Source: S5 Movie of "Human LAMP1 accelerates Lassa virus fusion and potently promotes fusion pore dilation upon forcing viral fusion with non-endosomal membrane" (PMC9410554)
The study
The authors track single HIV-1 particles carrying the Lassa virus glycoprotein on chicken DF-1 fibroblasts with or without human LAMP1, an intracellular receptor, and test what LAMP1 does in virus fusion.

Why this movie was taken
It is an example of one particle on a control (empty vector, pQCXIP) DF-1 cell under the forced-fusion protocol. Virus was bound in the cold to cells pre-treated with Bafilomycin A1 (blocks endosome acidification), then pH 5.0 buffer at 37°C was added and kept on during imaging. Red is mCherry, a content marker free inside mature particles and able to leave through a large enough opening. Green is YFP-Vpr, held in the viral core; it dims at acidic pH, so it reports pH inside the particle. Overlap looks yellow. The cell is not labelled. Single panel, maximum projection of 4 planes, acquired every 6 s; clock in min:s, playback slowed 10-fold in two stretches. Scale bar 2 µm. A white arrow may be added.

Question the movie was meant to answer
Do the green and red signals of the particle change after exposure to low pH, when, and how are any changes timed relative to each other?

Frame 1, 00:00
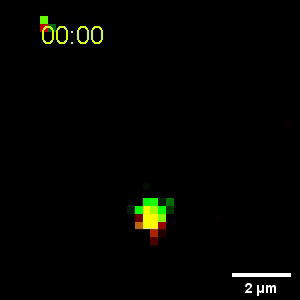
The particle is an HIV-1 core wrapped in a lipid envelope that carries the Lassa glycoprotein, and it sits on a DF-1 fibroblast that lacks human LAMP1. Lassa GP normally binds matriglycan on α-dystroglycan at the surface, rides into acidifying endosomes, and there low pH triggers its GP2 subunit to pull the two membranes together, with LAMP1 helping. Here Bafilomycin blocks the endosomal route, and the pH 5.0 bath supplies the trigger from outside, so any fusion should occur at or near the plasma membrane.

The two markers test separate steps. YFP-Vpr, held in the core, would dim if protons reached the interior and recover if a fusion pore connected it to neutral cytosol. mCherry would be lost only through an opening wide enough for a protein of roughly 27 kDa, so a small pore could restore pH without releasing it.

At time zero the particle still holds both: YFP-Vpr and mCherry are bright and largely overlap in one spot, as expected for an intact virion whose interior has not strongly acidified. The slight offset between them probably reflects channel registration or movement, because a virion of about 0.1–0.15 µm is far smaller than this blur. Nothing yet indicates fusion.

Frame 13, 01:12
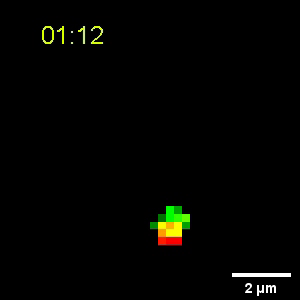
The virion's envelope is still a working barrier after about 72 s of imaging in pH 5.0 buffer: YFP-Vpr holds its starting level throughout, so the core has not acidified measurably, and mCherry remains with it, so no protein-sized opening has released the contents. A viral envelope normally resists protons, and only a membrane-permeable acid quenches YFP-Vpr at once in such particles [PMC10406333], so low pH outside need not mean low pH inside. Lassa GP may already be changing shape on the surface, but neither marker reports that step. A small pore to neutral cytosol is not excluded either, because without prior dimming it would produce no YFP recovery.

The overlap looks less even at 01:12, but the whole YFP-Vpr spot is as bright relative to mCherry as it was at the start, so this is registration and flicker, not proton entry.

The particle shifts by about 0.7 µm, with both markers moving together. This fits drift of the cell or virus movement on its surface, and says nothing about fusion.

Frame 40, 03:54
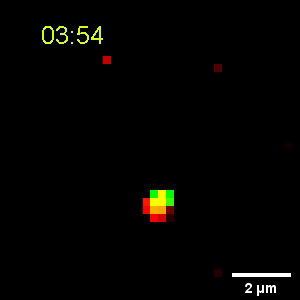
The virion has kept its contents through nearly four minutes of imaging in pH 5.0 buffer, but its interior may be starting to acidify. mCherry is as strong as at the start, so no opening large enough to empty the particle has formed. The isolated faint mCherry-channel points elsewhere are probably detector noise, since released protein would dilute into the cytosol or bath.

YFP-Vpr falls while mCherry does not: it is weakest at 02:24–02:42, recovers partly by 03:18, and from then to 03:54 holds about a quarter to a third below its level in the first minute. Frame-to-frame flicker is large, so the 02:24–02:42 dip and rise should not be called acidification followed by a pore. The lower plateau fits slow proton leak through the intact envelope; YFP bleaching could contribute. A strong pH drop is not seen.

Underneath, acid may already have triggered some Lassa GP, and the membranes could even be hemifused, with lipids mixed but no pore; neither marker would show this. The particle stays within about 1 µm of its earlier position, as expected for a bound virus on a slowly drifting cell.

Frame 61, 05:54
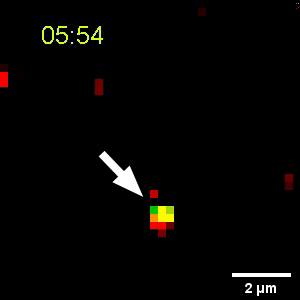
The virion's interior has acidified: YFP-Vpr falls steeply after 03:54 to under a tenth of its starting level at 05:24, while mCherry stays strong. That rules out focus drift or virus loss and points to protons entering an envelope still closed to protein. In other work, many pseudoviruses carrying Lassa GP become leakier to protons on a cell surface at pH 5.0, whereas particles without any glycoprotein acidify only at a slow baseline rate [PMC10406333]. Acid-triggered GP has therefore probably loosened this envelope too, although the movie does not show GP itself.

YFP-Vpr is still weak at 05:42, then returns to about half its starting level by 05:54, where the arrow marks the particle. A small pore into buffered cytosol would do this, but a partial rebound in a flickering signal does not establish one; a leak that briefly closes, or a change in focus between the two channels, could contribute. An open pore should keep YFP-Vpr bright, so persistence is the test.

mCherry remains with the core, so no protein-sized opening has formed. Its slightly smaller spot is within flicker.

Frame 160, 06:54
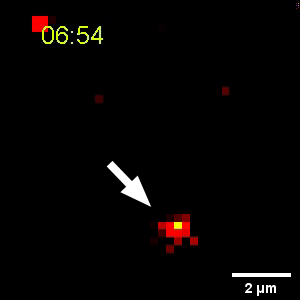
The virion's interior is acidifying again, so the rebound at 05:54 did not last. YFP-Vpr holds about two fifths of its starting level through 06:24, weakens from 06:30 and is near a tenth by 06:54, while mCherry stays strong. A pore that remained open to neutral cytosol should have kept YFP-Vpr bright, so the rebound was probably a fluctuation in a leaky envelope, or at most a pore that closed within about half a minute. Brief pore closures have been recorded with other viral glycoproteins [PMC3739801], but nothing here singles out that explanation.

mCherry is still concentrated with the core, and its ragged edge at 06:42–06:54 is not evidence of escape, because the total has not fallen. The envelope thus passes protons and not protein, as expected if acid-triggered Lassa GP has made it leaky without opening a lasting pore. A pore onto cytosol that is itself acidifying would look the same. Bleaching could add to the YFP-Vpr loss, so later frames must show whether the dimming lasts.

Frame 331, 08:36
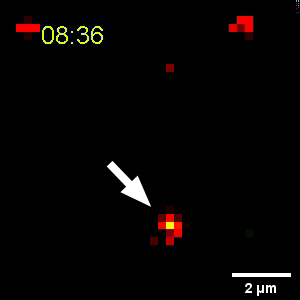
The virion stays full while its interior keeps acidifying. YFP-Vpr averages about a fifth of its starting level through 07:30 and about a tenth from 07:42 to 08:36, flickering around a small remnant without returning to its 05:54–06:24 level. The dimming therefore lasted. Protons are probably still leaking in from the pH 5.0 bath faster than the virion can hold them off, with no lasting link to buffered cytosol; bleaching could contribute, and the markers cannot separate the two.

mCherry is still concentrated around the core. Its spot looks compact at 07:24 and patchier by 08:36, but its total changes little and there is no abrupt drop, so this is flicker and not release. A pore wide enough for mCherry should have emptied the particle within seconds. Lassa GP may have changed shape enough to make the membrane leaky, but fusion itself is not seen.

The mCherry-only objects at the edges may be other acidified virions or cellular autofluorescence.

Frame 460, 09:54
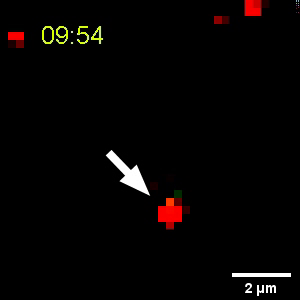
The virion still holds its contents, and its interior reaches its most acid state so far. mCherry is compact and strong at 09:54, so the patchier spot at 08:36 was flicker, and slow escape now looks less likely. No opening wide enough for mCherry has formed.

YFP-Vpr keeps a remnant of about a sixth of its starting level through 09:36, then drops to a trace at 09:42 and 09:54, with one bright point between them at 09:48. Strong mCherry in those frames argues against focus loss, so protons have probably continued to enter from the pH 5.0 bath. The remnant had lasted for more than two minutes, which suggests a slow approach to the outside pH rather than a single sudden breach of the envelope. YFP bleaching could add to it. Given the flicker, near-complete loss is provisional.

Nothing in this interval reports a connection to the cytosol. Whether the missing human LAMP1 slows fusion of this particle cannot be judged from one particle.

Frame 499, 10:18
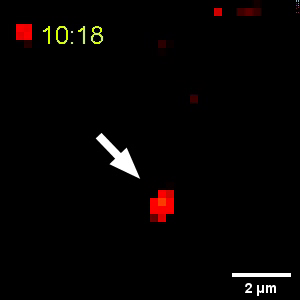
The virion is acid inside and still full, so the near-complete YFP-Vpr loss that was provisional at 09:54 now looks sustained. YFP-Vpr shows only a speck at 10:00, nothing visible at 10:06 and 10:12, and a faint trace at 10:18. That trace is within flicker and is not a pore opening. The core is unlikely to have left, because an opening that passes a core would also release mCherry.

mCherry shrinks at 10:12 but regains its full strength at 10:18. Escaped protein would not return, so this was not release. mCherry also tolerates pH 5 much better than YFP, which is why it can stay bright in an acidified particle.

YFP-Vpr has gone from its first loss to near extinction over about six minutes, with one partial rebound. Lassa GP has produced no lasting opening to the cytosol in this time, large or small: the particle is leaky to protons, but its membrane has not visibly joined the cell's. Some YFP bleaching remains possible.

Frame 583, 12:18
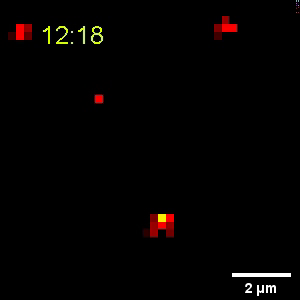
The virion stays acid inside and full, with almost no YFP-Vpr from 10:24 through 11:24. The only signal is a faint point beside the particle at 10:42, comparable to points elsewhere in the field, while mCherry remains compact and strong. Acidification is therefore lasting, with no sign of a pore to neutral cytosol, and Lassa GP has not made an opening that empties the particle.

A faint YFP-Vpr trace returns within the mCherry spot at 11:42 and 12:00, and one bright point by 12:18, about a tenth of the starting level in all. Because it builds over several samples, it is probably real, so the core is still present and YFP is not completely bleached. The interior may have become slightly less acid; so small a change does not establish a pore, and focus could contribute.

mCherry is dimmer and patchier at 12:18, within its usual flicker, so I would not call this release. The roughly half-micrometre shift fits drift.

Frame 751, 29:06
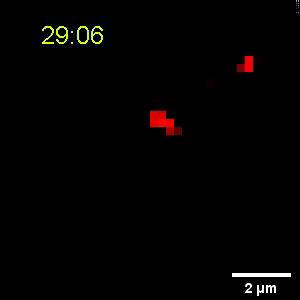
The virion remains full, and for about eleven minutes its interior is slightly less acid than before. From 12:18 to 23:06 a weak YFP-Vpr signal recurs within the mCherry spot in most samples, averaging about a tenth of its starting level and peaking at more than a quarter at 13:30. From 23:24 it is nearly absent, with only faint traces up to 25:48. The core was therefore still inside with usable YFP. Uneven proton leak, or brief pore flicker, could explain the weak return, but it never rises to a bright, lasting signal, so no stable pore to neutral cytosol is shown. Bleaching grows more likely with time.

mCherry stays in one compact spot, and its smaller outline at 29:06 is not convincing release, because the total has changed little since 23 min.

A YFP-Vpr-only object nearby, bright from about 26:06 to 28:12, is probably another particle, since this virion kept its mCherry and lies more than a micrometre away. The virion ends about 3.5 µm from where it was at 12:18, after a wandering path, through cell movement, surface motion or perhaps uptake; the unlabelled cell leaves this open.

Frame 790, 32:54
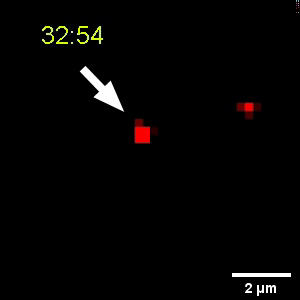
The virion is still full and still acid inside, with no sign of fusion. mCherry looks thin and broken at 29:42 and 30:18 but is compact again from 31:12 through 32:54. Protein that had escaped would not refill the particle, so those weak frames were flicker. Over half an hour mCherry has nevertheless declined gradually to about half its starting level, without a step; bleaching is the simplest reason, though slow leakage is not excluded. The arrow at 32:54 coincides with no visible loss of content.

YFP-Vpr stays essentially absent apart from a trace around 29:42–30:00, so the interior is probably still acidic, although bleaching can no longer be separated from low pH. With YFP this dark, either its sudden return or an abrupt mCherry loss would be needed to show a late pore.

The virion moves under 1 µm overall, while a nearby mCherry object seems to travel farther in another direction. Uniform cell drift therefore cannot explain both; local membrane or vesicle motion may contribute.

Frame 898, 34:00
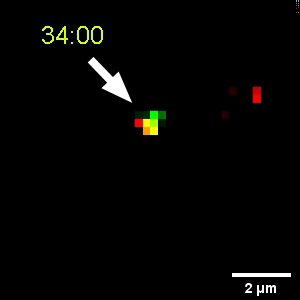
The virion's interior has abruptly returned toward neutral, most likely because Lassa GP has opened a small fusion pore to the cytosol. YFP-Vpr is essentially absent through 33:54, then bright by 34:00 where it overlaps mCherry: a return from background to about half its starting level within one 6 s interval, in a bath still at pH 5.0. Bleaching therefore cannot explain most of the long dark period: the core was still there, with its YFP quenched by acid.

mCherry is faint and scattered in several frames from 33:18 and weak from 33:36 to 33:54, but it recovers with YFP-Vpr at 34:00–34:06, so the dip was probably focus or movement and the pore has not emptied the particle. A pore that restores pH but holds back a protein of roughly 27 kDa must be narrow.

One frame cannot exclude a second YFP-bearing particle passing by, so persistence matters.

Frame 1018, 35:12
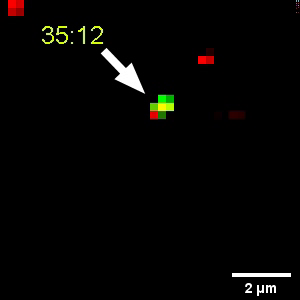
The virion's neutral interior has now lasted, so Lassa GP has probably opened a small fusion pore that stays connected to buffered cytosol. YFP-Vpr remains bright at every sampled time from 34:00 to 35:12, flickering around half its starting level without going dark. It also moves with mCherry over the roughly 0.7 µm shift by 35:12, so a second particle passing by is now unlikely.

The pore has not emptied the virion: mCherry is weak in several frames, as at 34:12–34:18 and 34:36, but is clear again at 34:48 and still overlaps YFP-Vpr at 35:12. Its somewhat smaller spot is within earlier flicker, though slow partial leakage is not excluded. The acid-triggered protein therefore seems able to start a pore without human LAMP1 but has not enlarged it here; this single control cannot show what LAMP1 would add. In cell–cell fusion, too, Lassa GP can fuse DF-1 cells that lack the human receptor at pH 5.0, though less efficiently than with it [PMC8448326].

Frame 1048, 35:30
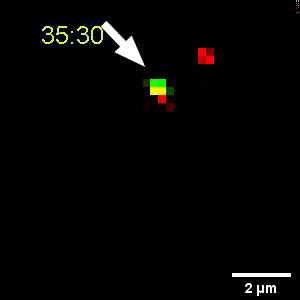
The virion's interior stays near neutral 90 s after the recovery near 34:00, so the inferred small pore has probably remained open to buffered cytosol. YFP-Vpr is bright throughout this interval; with pH 5.0 buffer still outside, a pore that had closed would let slow proton leak dim it again, though perhaps not within 18 s.

The pore still has not emptied the virion. mCherry weakens at 35:18 but is strong again at 35:24 and 35:30, so that dip was not release; a nearby mCherry object fades and returns at about the same times, which favours focus or detection flicker. In other viral systems, widening a pore costs more energy than opening one, so too few active Lassa GP trimers could be stalling it here; that is a guess.

YFP-Vpr and mCherry move together by about 0.5 µm while that neighbour barely moves, which suggests local membrane motion rather than whole-cell drift.

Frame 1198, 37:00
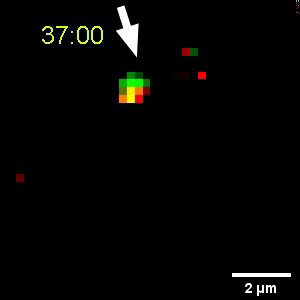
The virion's interior stays near neutral three minutes after the recovery near 34:00, so the small fusion pore has probably stayed open, or at least open most of the time, to buffered cytosol. YFP-Vpr flickers, dipping to about half its recent level at 36:48, but is never lost and is bright again at 37:00. The fading before 05:24 took little more than a minute, so had the pore closed soon after 34:00, renewed proton leak should probably have shown by now.

The pore still has not emptied the virion: mCherry stays beside and overlapping the core throughout, with no stepwise loss. Lassa GP is therefore still paused between pore opening and enlargement in this cell without human LAMP1. Slight leakage could be hidden by flicker.

One alternative is uptake into a Bafilomycin-treated vesicle whose pH rose, neutralising the virion without fusion, but the recovery within about 6 s favours a pore. Both markers move together by about 0.9 µm, so core and content remain in one particle; their steady offset is probably channel registration rather than separation.

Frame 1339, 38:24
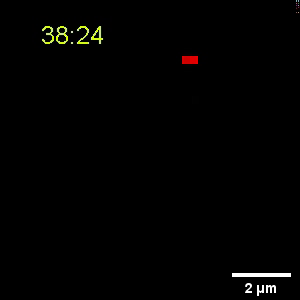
The fusion pore has now widened enough to empty the virion, ending the pause at a small pore. mCherry still overlaps the core at 37:30 and is gone at 37:36, while YFP-Vpr stays as bright as before. Neighbouring mCherry objects are also dim at 37:36 and 37:42, so focus could mimic a frame or two of loss, but mCherry is still missing from the particle at 38:06, when signal elsewhere is strong again. Release therefore took at most 6 s, about 3.5 min after the recovery near 34:00. Rupture into the pH 5.0 bath should have quenched YFP-Vpr at once, so the content probably entered the cytosol.

YFP-Vpr then decays steadily, halving about every 15 s, is last seen at 38:12 and is undetectable at 38:18 and 38:24. Cores are known to shed tagged Vpr after fusion, but usually with a half-time near 10 min [PMC4625717], so this loss is fast for shedding alone. Cytosol acidifying next to the pH 5.0 bath, or movement out of focus, could contribute; these markers cannot distinguish them. Human LAMP1 is thus not strictly required for pore enlargement, though one particle cannot show whether it would speed it up.

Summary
Lassa GP on this HIV-1 particle fuses viral and cell membranes when acid triggers it. YFP-Vpr in the core reports internal pH, and mCherry reports whether the contents are retained. YFP-Vpr held its level for the first minute in pH 5.0 buffer, slipped by about a quarter by 03:54, and fell to under a tenth by 05:24 while mCherry stayed, so protons had entered an envelope still closed to protein. YFP-Vpr rebounded to about half at 05:54, but this decayed within a minute and the signal was nearly gone by 10:06; the rebound was a fluctuation or at most a brief opening, not a lasting pore. A weak YFP-Vpr signal, about a tenth of the start, recurred from 12:18 to 23:06, then almost vanished until 33:54. By 34:00 YFP-Vpr was back at about half its starting level and stayed bright for over three minutes, as expected if a small pore had joined the interior to neutral cytosol. Between 37:30 and 37:36 mCherry disappeared while YFP-Vpr stayed bright, so the pore had probably enlarged. YFP-Vpr was last seen at 38:12.

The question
Yes, both signals change, and the order is clear for this particle. YFP-Vpr dims first (mainly 03:54–05:24, then after a brief rebound from 06:30 to about 10:00), recovers between 33:54 and 34:00, and mCherry is lost between 37:30 and 37:36, about 3.5 minutes later. YFP-Vpr disappears last, between 38:12 and 38:18. The sequence fits acidification, small pore, then enlargement. The late steps are each timed to one 6 s interval; the early acidification is spread over about six minutes and blurred by flicker. mCherry also declines gradually to about half by 33 minutes, probably by bleaching, but its final loss is a step. It cannot show what LAMP1 changes.

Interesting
1. The virion acidified slowly and unevenly before it fused. In other work, Lassa GP particles on cells at pH 5.0 often leak protons faster than particles without GP [PMC10406333], so triggered GP probably made this envelope leaky; baseline leak could also contribute, and the cause of the 05:54 rebound is unknown. Test: track particles with fusion-dead GP or no GP at pH 5.0 with a second, acid-resistant marker on the core.

2. The pore formed about 24 minutes after near-complete acidification, then took 3.5 minutes to enlarge. Two other forced-fusion particles from this study acidified at about 1.3–1.4 minutes and recovered at about 6 and 43 minutes, so the delay varies widely. Some GP apparently stayed functional at pH 5.0, or a slow step held it back, perhaps recruiting enough active trimers. The delay is fairly certain for this particle; the cause is a guess. Test: compare both delays across many particles, GP densities, and cells with and without LAMP1, and use content markers of several sizes.

3. YFP-Vpr vanished within about 42 s of mCherry release, halving about every 15 s. Cores usually shed tagged Vpr far more slowly, with a half-time near 10 minutes [PMC4625717], and another forced-fusion particle that kept its contents held its recovered YFP-Vpr for about 16 minutes. Fast shedding, acidified cytosol or focus could each contribute; confidence in any one is low. Test: add a capsid label and a cytosolic pH sensor, then restore neutral buffer.

